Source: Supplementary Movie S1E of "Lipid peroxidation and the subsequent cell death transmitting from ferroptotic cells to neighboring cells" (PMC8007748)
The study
The authors induce ferroptosis, an iron-dependent form of cell death involving lipid peroxidation, in cultured mouse cells and ask whether treated cells affect neighbours that were not directly exposed to the inducer.

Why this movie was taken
It is one of a set of coculture time-lapses. Wild-type mouse embryonic fibroblasts (MEFs, unmarked) were exposed to 10 µM erastin, a ferroptosis inducer, for 24 h. The medium was then exchanged to remove erastin, and MEFs from Kusabira Orange (KuO) mice were added, in annexin V binding buffer with 10% serum. Other movies in the set show wild-type cells without erastin. Single merged panel: grey, oblique-contrast transmitted light; red, KuO, marking the added cells; green, FITC-annexin V, used as a cell death marker. ×20 lens, one image every 10 min for 15 h, starting 1 h after KuO cells and annexin V were added (91 frames). No clock is printed. The white scale bar is unlabelled; it is probably 50 µm, as in the related figure, but this is unsure.

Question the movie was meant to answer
What happens over time to the KuO-marked cells and to the unmarked cells around them, and where and when does annexin V signal appear, if at all?

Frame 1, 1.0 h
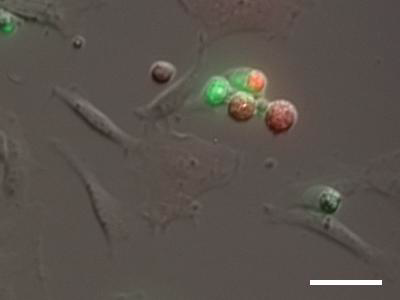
The system is a mixed culture of fibroblasts that tests whether ferroptotic damage can pass from cell to cell. Erastin is known to block cystine import through system xc⁻, which depletes glutathione and starves GPX4, the enzyme that detoxifies lipid peroxides; with iron present, peroxidation spreads through the membranes until they fail. The KuO fibroblasts were added after erastin was removed, so death among them could reflect something passed on by treated neighbours, although residual drug, handling stress or the binding buffer could also contribute. Annexin V binds phosphatidylserine, normally held on the inner leaflet, so it reports either lipid exposure or a ruptured membrane and cannot by itself identify ferroptosis.

At 1 h, death is already present but patchy. Many unmarked fibroblasts remain flat or spindle-shaped and attached, with no clear annexin V signal, so they have survived the exposure so far. A few rounded cells bind annexin V, including one lying against a spindle-shaped fibroblast. In the central cluster, three KuO cells are round, probably because they have not yet spread. Two larger ones are mostly annexin-negative. The third is smaller and brighter but holds about as much total KuO as the others, so it is probably a compact whole cell rather than a fragment. It sits against or within a strongly annexin V-positive, apparently unmarked cell, whose signal overlaps it. The large flat cell above carries faint KuO signal, so it may be an added cell that has already spread.

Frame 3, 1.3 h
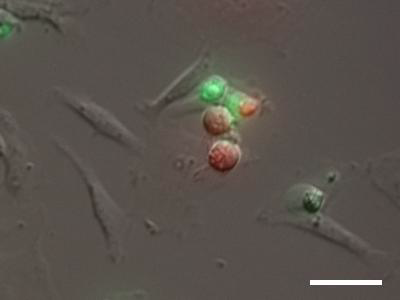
The added KuO fibroblasts are still loosely attached, and they are being repositioned before any of them clearly dies. The outermost round KuO cell swings around the cluster and settles over the area of a flat unmarked fibroblast. If the bar is 50 µm, it covers roughly 30 µm in the last 10 minutes, too fast for ordinary fibroblast crawling, so it is probably a passive swing on a weak tether. Fine processes now flank its base; they could be first adhesions or part of the flat cell beneath. A separate round cell drifts across the culture and out of view, so it had not attached.

Annexin V binding stays on the cells that already had it. Both larger round KuO cells remain essentially negative despite continued contact with the dead cluster, so contact has not produced detectable lipid exposure in 20 minutes. The small KuO cell stays bright, and ruffled projections now lie at its outer edge; they may be protrusions of a living cell, blebs, or part of a cell beneath.

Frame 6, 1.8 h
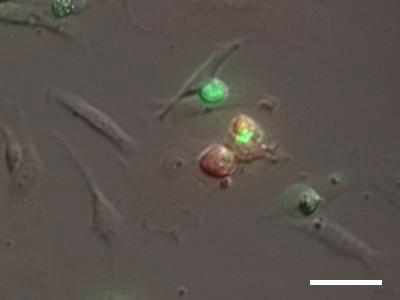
The added KuO fibroblasts are becoming motile and starting to spread, and they part company with one dead cell while keeping hold of other dead material. The strongly annexin V-positive round cell stays beside the unmarked spindle fibroblast as the KuO group separates from it. The middle KuO cell puts out short processes from 1.5 h and by 1.8 h has flattened into an irregular shape with branched protrusions, which suggests active adhesion and a working cytoskeleton. The outer KuO cell becomes asymmetric and gains a small knob, either a protrusion or a bleb.

The annexin V-positive material and small KuO body travel with the middle cell and compact against it. This could be the start of engulfment or simple sticking. Neither larger KuO cell shows an annexin V rim, so neither is clearly dying. The ruffles I assigned to the small body remained behind as it moved, so they probably belong to an unmarked cell beneath.

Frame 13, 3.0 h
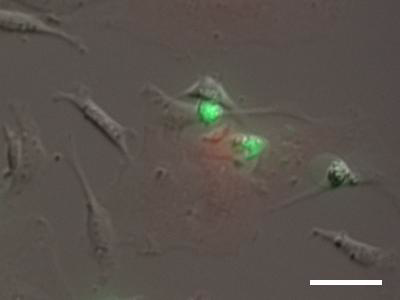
The two larger KuO fibroblasts complete their attachment and spread, the opposite of what an early ferroptotic death would look like. The outer cell sends out thin processes and turns angular by 2.0 h, flattens by 2.2 h, and becomes a broad sheet by 2.7 h. Integrin adhesion and actin-driven protrusion probably drive this. Its KuO signal fades as it thins; leakage could also dim it, but the continued spreading and lack of an annexin V rim argue against rupture. The middle cell also flattens into a faint, granular sheet on the other side.

The small KuO cell probably spreads too. It stays round and bright until 2.0 h, then elongates away from the annexin V-positive mass at 2.2 h, and from 2.3 h a denser KuO patch lies along the upper part of the broad sheet. KuO in the whole group falls between 2.0 and 2.3 h by only about a quarter of what that cell held, so sudden lysis is unlikely, although overlap of the spread cells leaves its outline unsure. The vesicular body against the dead mass carries no KuO and is probably part of the corpse. By 3.0 h annexin V labelling extends over much of that clump.

The unmarked spindle fibroblast contracts against its dead neighbour without becoming annexin V-positive, so this may be motility or early distress. The weakly annexin V-positive cell nearby keeps its pale balloon, consistent with membrane failure.

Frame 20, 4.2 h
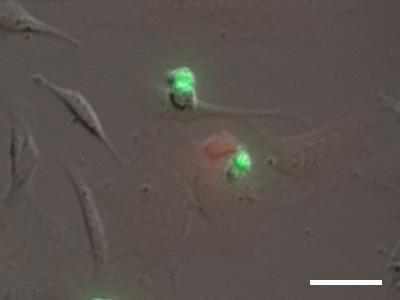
The unmarked fibroblast beside the strongly annexin V-positive cell loses its spread shape. It bulges against the dead cell by 3.2 h, still has two processes at 3.7 h, then collapses within about 10 minutes into a granular round body trailing one long process. Actomyosin contraction after loss of adhesion probably drives this; it could be the retraction phase of motility or early distress, and shape alone cannot yet decide. Mitotic rounding is less likely given the coarse texture. The dead neighbour swings round with it, so the two are attached. By 4.2 h annexin V signal may reach the rounded cell, but overlap and glow prevent calling it positive.

The denser KuO patch draws together into a compact cell between 3.2 and 3.5 h, probably the small added cell, now lying over the outer cell's sheet. It remains motile: it touches this dead cell at 3.7 h, retracts and rounds, then meets the other annexin V-positive clump again by 4.0 h. The clump had separated in between, so it had not been engulfed. Repeated contact still produces no annexin V rim on KuO cells. The ballooned cell leaves view, its outcome unknown.

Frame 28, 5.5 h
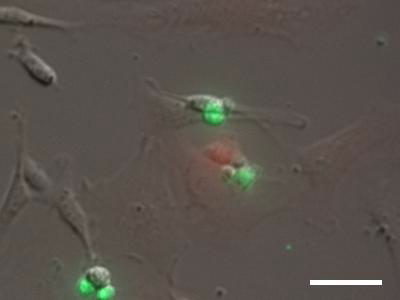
The unmarked fibroblast that had rounded against its annexin V-positive neighbour recovers its spread shape, so its rounding was reversible shape change rather than death. It stays compact until about 4.8 h, lengthens by 5.0 h, and by 5.3 h is a spindle with a process at each end and the dead cell still attached to its side. Annexin V remains on that attached body, and the fibroblast itself looks unlabelled. Rebuilding adhesions and protrusions requires a working cytoskeleton. Only one spread cell emerges, so division is not supported.

Another unmarked fibroblast shortens as it moves away, pulling in its rear by 5.0 h without annexin V binding, as in crawling. At the culture's lower edge, a granular round cell comes into view flanked by annexin V-positive bodies; it is unlabelled itself, and a living spindle cell reaches it with a process.

The compact KuO cell keeps its signal and shows no annexin V rim beside the fragmented dead clump. Over this interval, contact with dead cells has not visibly spread death.

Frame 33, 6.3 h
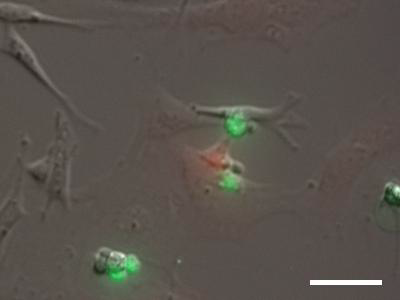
The surviving fibroblasts are adhering and crawling normally while the dead cells stay loose. The short unmarked cell whose rear had retracted sends out a thin process from 5.7 h and is a long spindle by 6.3 h, which supports crawling. The fibroblast carrying the dead cell flattens further and branches at one end; only its attached passenger is clearly annexin V-positive.

The compact KuO cell becomes angular, with pointed processes and no annexin V rim, so it is probably spreading while still touching the dead clump.

At the lower edge, the spindle cell keeps contact with the annexin V-positive group until 6.0 h, then withdraws its process by 6.2 h and remains spread. The group rolls as it comes free; signal overlaps the granular cell, but rotation could explain this, so I cannot call it newly positive.

A detached granular cell with a clear balloon, suggesting membrane failure, appears at 6.2 h. A similar, faintly annexin V-positive cell is at the opposite edge at 6.3 h, probably the same one drifting.

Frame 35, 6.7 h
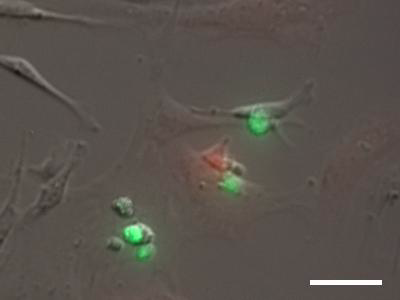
The dead and detached material at the lower edge comes apart while the attached cells keep moving. The group opens into a chain by 6.5 h and scatters by 6.7 h, showing two clearly annexin V-positive bodies and about three granular ones with little or no signal. What I called one granular cell was therefore several bodies, either rounded cells or fragments, and the earlier overlap came from rotation, not new labelling. Weak cohesion and fluid movement probably separate them. Lack of annexin V does not prove the granular bodies are alive.

The fibroblast carrying the dead cell polarizes: its cell body and passenger advance steadily, roughly 15 µm in 20 minutes if the bar is 50 µm, toward its extended branch, while side branches thin and a long tail trails behind. This suggests actomyosin-driven crawling with working adhesions, despite prolonged contact.

The compact KuO cell stays angular, with no annexin V rim beside the dead clump, so death still has not visibly passed to it.

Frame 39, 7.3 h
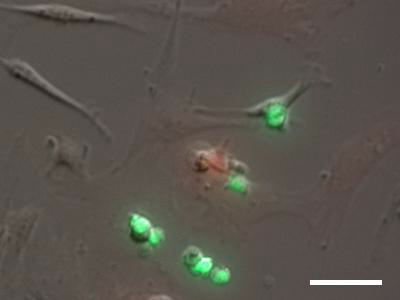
Loose dead material is redistributing across the culture faster than living cells change, so new contacts here need not mean new deaths. A granular body with a pale balloon abruptly appears against the compact KuO cell at 7.0 h and stays there. It has probably drifted in and stuck, perhaps one of the scattered bodies or the ballooned cell seen earlier; a large bleb from the KuO cell or the flat cell beneath is less likely but possible, since some KuO signal overlaps it. It shows no clear annexin V, and the KuO cell keeps its signal and pointed process without an annexin V rim.

The scattered bodies regroup by 6.8 h, and a separate annexin V-positive chain arrives at 7.3 h, already labelled, which argues for transport.

The fibroblast carrying the dead cell keeps crawling, but more slowly, its body thickening behind an extended front. Two overlapping unmarked fibroblasts separate by 7.2 h; the one left behind becomes stellate, and neither binds annexin V.

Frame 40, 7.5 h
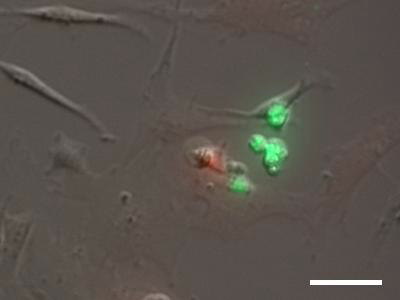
The ballooned granular body against the compact KuO cell is turning in place rather than newly swelling. It already carried a broad pale dome when it arrived, and at 7.5 h the dome shows more clearly because the granular core has shifted under it and overlaps the KuO signal more. A balloon of this kind is what water entry through a failing membrane would produce, and a single swelling bleb before rupture is known in fibroblasts treated with erastin (PMC8167089), so this is probably a dead cell from elsewhere that stuck. The dome shows no obvious KuO, which should fill a bleb open to the KuO cell's cytosol, and that cell's angular part stays bright. Neither dome nor cell shows an annexin V rim, so the KuO cell looks alive.

The annexin V-positive chains leave the lower culture, and a compact, already bright clump appears between the KuO cell and the fibroblast carrying its dead passenger. If it is one of those chains, it moved at least 90 µm in 10 minutes, if the bar is 50 µm, so fluid carried it. That fibroblast keeps its processes and scarcely advances.

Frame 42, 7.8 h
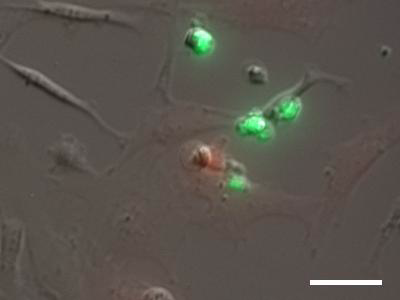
Dead material carried by fluid collides with living fibroblasts without visibly harming them. The annexin V-positive clump meets the rear of the fibroblast carrying the dead passenger by 7.7 h and compacts there. That fibroblast stays unlabelled and crawls on, its body and passenger advancing roughly 9 µm if the bar is 50 µm, while its front broadens. Another bright group arrives already labelled, again carried by fluid. The neighbouring spindle fibroblast extends its tip, unaffected.

The compact KuO fibroblast holds its ground beside the ballooned granular body. Its outline looks softer at 7.8 h because the granular core partly covers it, but its total KuO stays within about 10% of its level at 7.5 h, so its membrane has not let soluble protein escape. Its thin pointed process can still be made out, and there is no clear annexin V rim.

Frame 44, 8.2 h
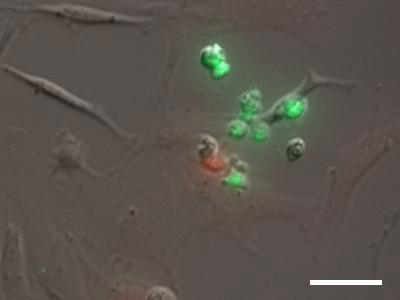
The compact KuO fibroblast draws in but does not lose its contents. Its thin pointed process, still present at 8.0 h, is gone by 8.2 h, and the cell becomes a shorter, compact body with its total KuO unchanged, as expected of contraction with an intact membrane. It may be stressed, but it shows no annexin V rim. The granular body pivots to sit beside the KuO signal with little KuO of its own, and its wide pale dome is less distinct as it turns. This favours a separate dead cell stuck to the KuO cell.

The annexin V-positive clump behind the crawling fibroblast opens into two round bodies and a lobed one, each dimmer than the stacked clump, so they were already labelled and no new death is needed. The fibroblast stays unlabelled and hardly advances relative to its neighbours, still holding its passenger, perhaps pausing. A granular unlabelled body leaves, and a similar one appears nearby, probably carried by fluid.

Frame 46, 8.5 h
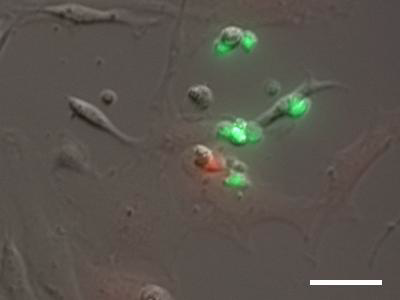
The unmarked spindle fibroblast near the stellate cell releases one end and shortens sharply, as a crawling cell does when its rear adhesions give way. That end recoils roughly 35 µm by 8.3 h, if the bar is 50 µm, and farther by 8.5 h, while the opposite tip stays anchored. The body thickens but does not bind annexin V. Stored tension and actomyosin contraction probably drive the recoil; early distress is possible, but similar shortening was reversible here.

The compact KuO fibroblast keeps its bright signal with no annexin V rim. The pale balloon shows clearly again around the granular body beside it, so that body's swollen membrane persists.

The annexin V-positive bodies behind the passenger-carrying fibroblast stack up and brighten through overlap, while the upper group separates into two labelled bodies and a mostly unlabelled granular one. New loose bodies appear by 8.5 h, probably carried by fluid. The passenger-carrying fibroblast remains attached and unlabelled, barely advancing.

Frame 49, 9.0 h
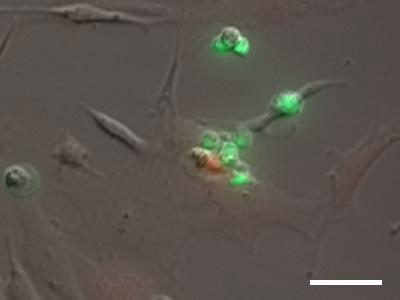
The KuO fibroblast gains more dead neighbours without visibly dying itself. By 8.8 h the annexin V-positive cluster shifts from the passenger-carrying fibroblast's rear onto the KuO cell, already labelled and probably carried by fluid. The KuO cell narrows slightly but keeps its signal and shows no annexin V rim of its own.

The recoiled spindle fibroblast recovers. Its body moves roughly 20 µm toward its anchored tip, if the bar is 50 µm, trailing a fine tail, so rear release during crawling now fits much better than distress.

The passenger-carrying fibroblast loses its side branch by 8.8 h, while its dead passenger comes to lie over its thick body. Annexin V signal now overlaps that body, so I cannot exclude new labelling there, but the unlabelled, extended processes favour rolling or partial wrapping.

A detached granular cell enters at the far edge; by 9.0 h it shows a broad balloon with a faint annexin V rim, suggesting membrane failure. Rapid swelling or simple rotation could have revealed it.

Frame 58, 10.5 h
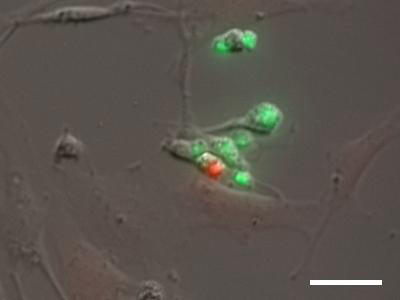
The compact KuO fibroblast collapses into a ball, the first death-like change in an added cell that had spread. It lies stretched between corpses until about 10.0 h, then loses its extensions within 20–30 minutes. Between 9.3 and 10.5 h its bright area shrinks by about 40% while its peak KuO roughly doubles, as its contents gather in a thicker, rounder body. Retained KuO and no clear annexin V rim argue against rupture. Detachment or early death would fit: erastin-treated fibroblasts round before their membranes break (PMC8167089), and annexin V can bind only late (PMC12500960).

The unmarked stellate fibroblast rounds too. It pulls in its edges from about 9.2 h and by 10.0 h is a compact granular body on thin retraction fibres, its annexin V at background. A ballooned, faintly labelled cell drifted in beside it before this and stays through 10.3 h; it may have harmed the fibroblast, but so may its own erastin exposure.

The unmarked spindle fibroblast crawls into the annexin V-positive cluster by about 9.5 h and draws in its tail by 10.3 h, still unlabelled. The passenger-carrying fibroblast loses its leading process after 10.2 h and rounds. Annexin V covers much of it but is no stronger in total than before, so the passenger probably accounts for it.

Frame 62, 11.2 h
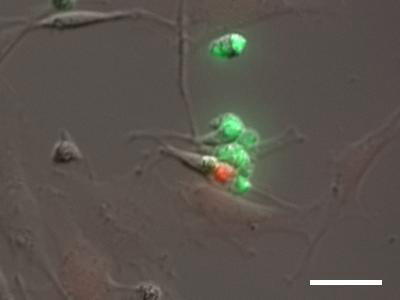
The fibroblast carrying the dead cell is probably reversing direction rather than dying. Its rounded end moves back along the remaining process, roughly 25 µm if the bar is 50 µm, while that process shortens and thickens into an unlabelled, tapered body. A fine process beyond it lengthens, probably its new front. Annexin V stays concentrated on the sphere at the trailing end, at about the strength it has had since 1 h, as expected if the passenger is being towed, although overlap still hides part of the fibroblast.

The unmarked spindle fibroblast touching the cluster elongates and stays unlabelled. A thin process also grows out past the dead bodies on the far side, but its owner is hidden.

The annexin V-positive bodies pack more tightly, probably dragged by these living cells; their signal was already there. The KuO cell shifts with them, still round and bright without a rim, and does not respread as the rounded fibroblast did earlier. The granular body separates more clearly from it, further supporting a separate dead cell. The formerly stellate fibroblast also stays compact and unlabelled, with one short spike left. Another labelled body enters near the upper spindle cell.

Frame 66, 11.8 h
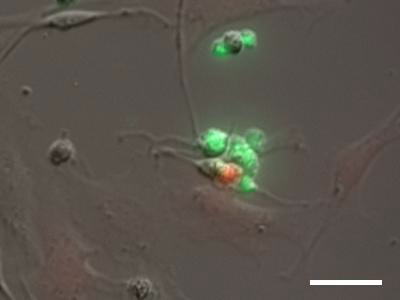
The living fibroblasts keep rearranging the dead cells, with no clear new annexin V labelling. The labelled sphere at the top of the cluster shifts toward the neighbouring processes, by roughly 15 µm if the bar is 50 µm. The slender unlabelled structure beneath it disappears from view by 11.5 h. Towing by a contracting fibroblast probably explains this, but crowding hides which cell body owns which process, so my reversal account is less secure.

The tapered unlabelled fibroblast beside the KuO cell gathers its body toward the cluster by 11.8 h, leaving a thin process behind. Similar shortening here has been reversible. The KuO cell lengthens briefly at 11.3–11.5 h, then compacts, still bright and without a clear annexin V rim, which argues against rupture.

A detached cell with a bright annexin V core and a broad, faintly labelled balloon appears only at 11.7 h; it probably has a failed membrane and drifted through. The upper group turns or loosens, exposing a mostly unlabelled granular body between two labelled ones.

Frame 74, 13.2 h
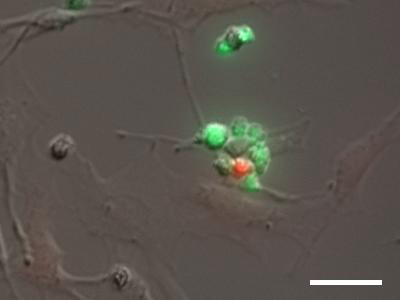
A living fibroblast probably pushes its body into the middle of the dead cluster and spreads the corpses apart. The tapered unlabelled cell beside the KuO cell draws inward from 12.0 h as its processes shift up against the bright annexin V-positive sphere, and from 12.5 h a smooth, largely unlabelled body fills the space between that sphere and the lobed mass. One labelled body is displaced outward by 12.3 h; it was already positive, so no new death is needed. The coarse granular body reappears beside the KuO cell at 13.2 h, so I may have assigned its granularity to the tapered fibroblast at 11.8 h. A pale lobe under the KuO cell comes and goes, but the cell stays bright and compact without a clear annexin V rim.

Near the lower edge, the faintly KuO-positive flat cell narrows to a peak by 12.5 h, then relaxes, while an unlabelled granular body joined to it by a process moves about 16 µm, if the bar is 50 µm, probably towed. The upper group's brighter label probably reflects rotation.

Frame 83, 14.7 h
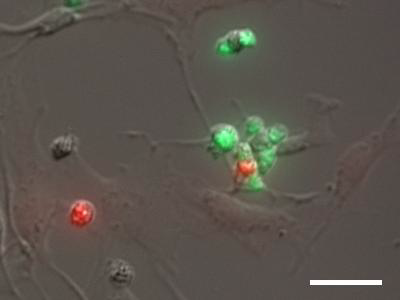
The living fibroblast inside the dead cluster is probably crawling out of its far side, which supports my earlier reading. Its process there gains a ruffled tip by 13.7 h and extends, while the smooth body shrinks from the middle. By 14.7 h a dark, elongated, unlabelled body lies beyond the corpses, and one already labelled corpse has moved about 15 µm that way, if the bar is 50 µm.

The granular body beside the KuO cell swings to its other side by 13.7 h and now carries speckled annexin V, fainter at 13.2 h. This may be late lipid exposure or rupture, or a labelled face turned into view. The KuO cell itself has stayed rounded for more than four hours, with its KuO kept and no clear rim of its own, so this is no longer the brief rounding seen in crawling cells here.

A bright, round, annexin V-negative KuO cell, absent at 14.5 h, appears at 14.7 h. It probably drifted in, so it is an added cell that detached or never attached. The faint KuO sheet persists nearby, which argues against that flat cell having rounded. The lower granular body, still unlabelled, loses its earlier process to that sheet.

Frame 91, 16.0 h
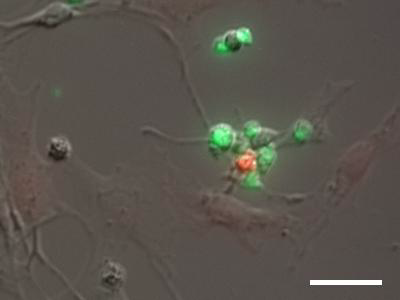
The compact KuO cell ends rounded and lobed, about five and a half hours after it collapsed, so it is probably dying. Its KuO is retained and no annexin V rim is clear, although neighbouring signals mix over it, so its membrane has probably not ruptured. Companion erastin cocultures show KuO cells rounding, turning mottled and detaching while still bright and annexin-negative, whereas KuO cells in the two erastin-free ones stay spread. The formerly stellate unmarked fibroblast likewise ends as a rounded, unlabelled granular ball, as does the body at the lower edge. Delayed death in these cells therefore need not show as annexin V binding.

The living fibroblast threaded through the dead cluster keeps spreading away from it. Its flat front broadens and reaches outward by 16.0 h. An already labelled corpse follows, separating mainly between 15.5 and 15.8 h and ending about 19 µm away if the bar is 50 µm, probably towed. A tapered, mostly unlabelled body remains among the corpses, so I may have been early in saying its body was crawling out.

The round KuO cell is gone by 14.8 h, confirming that it drifted through, and a ballooned, annexin V-negative cell passes at 15.5 h. The granular body's speckles fade as it shifts, favouring rotation. The flat KuO cells stay spread and unlabelled, so any spread of death is selective here.

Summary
Erastin blocks cystine import, depleting glutathione and weakening GPX4, so iron-driven lipid peroxidation can rupture membranes. At 1.0 h a few rounded, apparently unmarked cells already bind annexin V, while many treated fibroblasts remain spread. Three round KuO cells lie in the central cluster. The two larger ones flatten by 3.0 h; the small bright one leaves the dead material at about 2.2 h and probably becomes the compact, motile KuO cell seen from 3.5 h. An unmarked fibroblast rounds against a dead neighbour at about 4 h, then respreads by 5.3 h and tows the corpse as it crawls. From 6.2 h loose corpses and ballooned cells drift through the field, and a dead cluster gathers around the compact KuO cell from 8.8 h. That cell collapses into a ball by 10.5 h and never respreads, ending lobed but still bright. An unmarked stellate fibroblast also rounds from about 9.2 h and stays a granular ball. Living fibroblasts probably crawl into the cluster and pull corpses apart until 16.0 h.

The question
The movie answers this partly. Annexin V is present from the first frame (1.0 h), mainly on rounded cells without evident KuO. Most later increases come from labelled bodies arriving, rotating or stacking (7.3–10.5 h), and I saw no unequivocal switch from negative to positive. Among the added cells, flat KuO cells remain attached and unlabelled at 16.0 h, but the compact KuO cell, in contact with corpses for hours, is probably dying from about 10 h. It keeps its KuO and shows no clear annexin V rim. Similar KuO rounding occurs in companion erastin cocultures and not in the two erastin-free ones, which fits transmission to an untreated cell. One field with few cells cannot establish it; residual drug or poor attachment remain possible, and counts across fields are needed.

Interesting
First, KuO cells diverge: flat ones survive while the compact one, lying among corpses, collapses (10.0–10.5 h). Ferroptosis can pass between closely apposed membranes elsewhere (PMC11947162), so contact may matter. I am confident of the collapse, not of its cause. Tracking many KuO cells by contact time, with ferrostatin-1, an iron chelator or a caspase inhibitor, would test it.

Second, cells round or balloon with little or no annexin V (10.0–16.0 h). They may be in an early stage before lipid exposure, or dead but poorly labelled, so annexin V may undercount death; in erastin-treated cells elsewhere its signal rose late (PMC12500960). I am confident of the weak signal only. SYTOX, calcein and C11-BODIPY would stage them.

Third, living fibroblasts tow and rearrange corpses without clearly engulfing them (5.5–16.0 h). This could be adhesive tethering or stalled phagocytosis. I am fairly sure of the towing, not of its mechanism. Membrane dyes, pHrodo-labelled corpses and integrin or actin inhibitors would distinguish these.

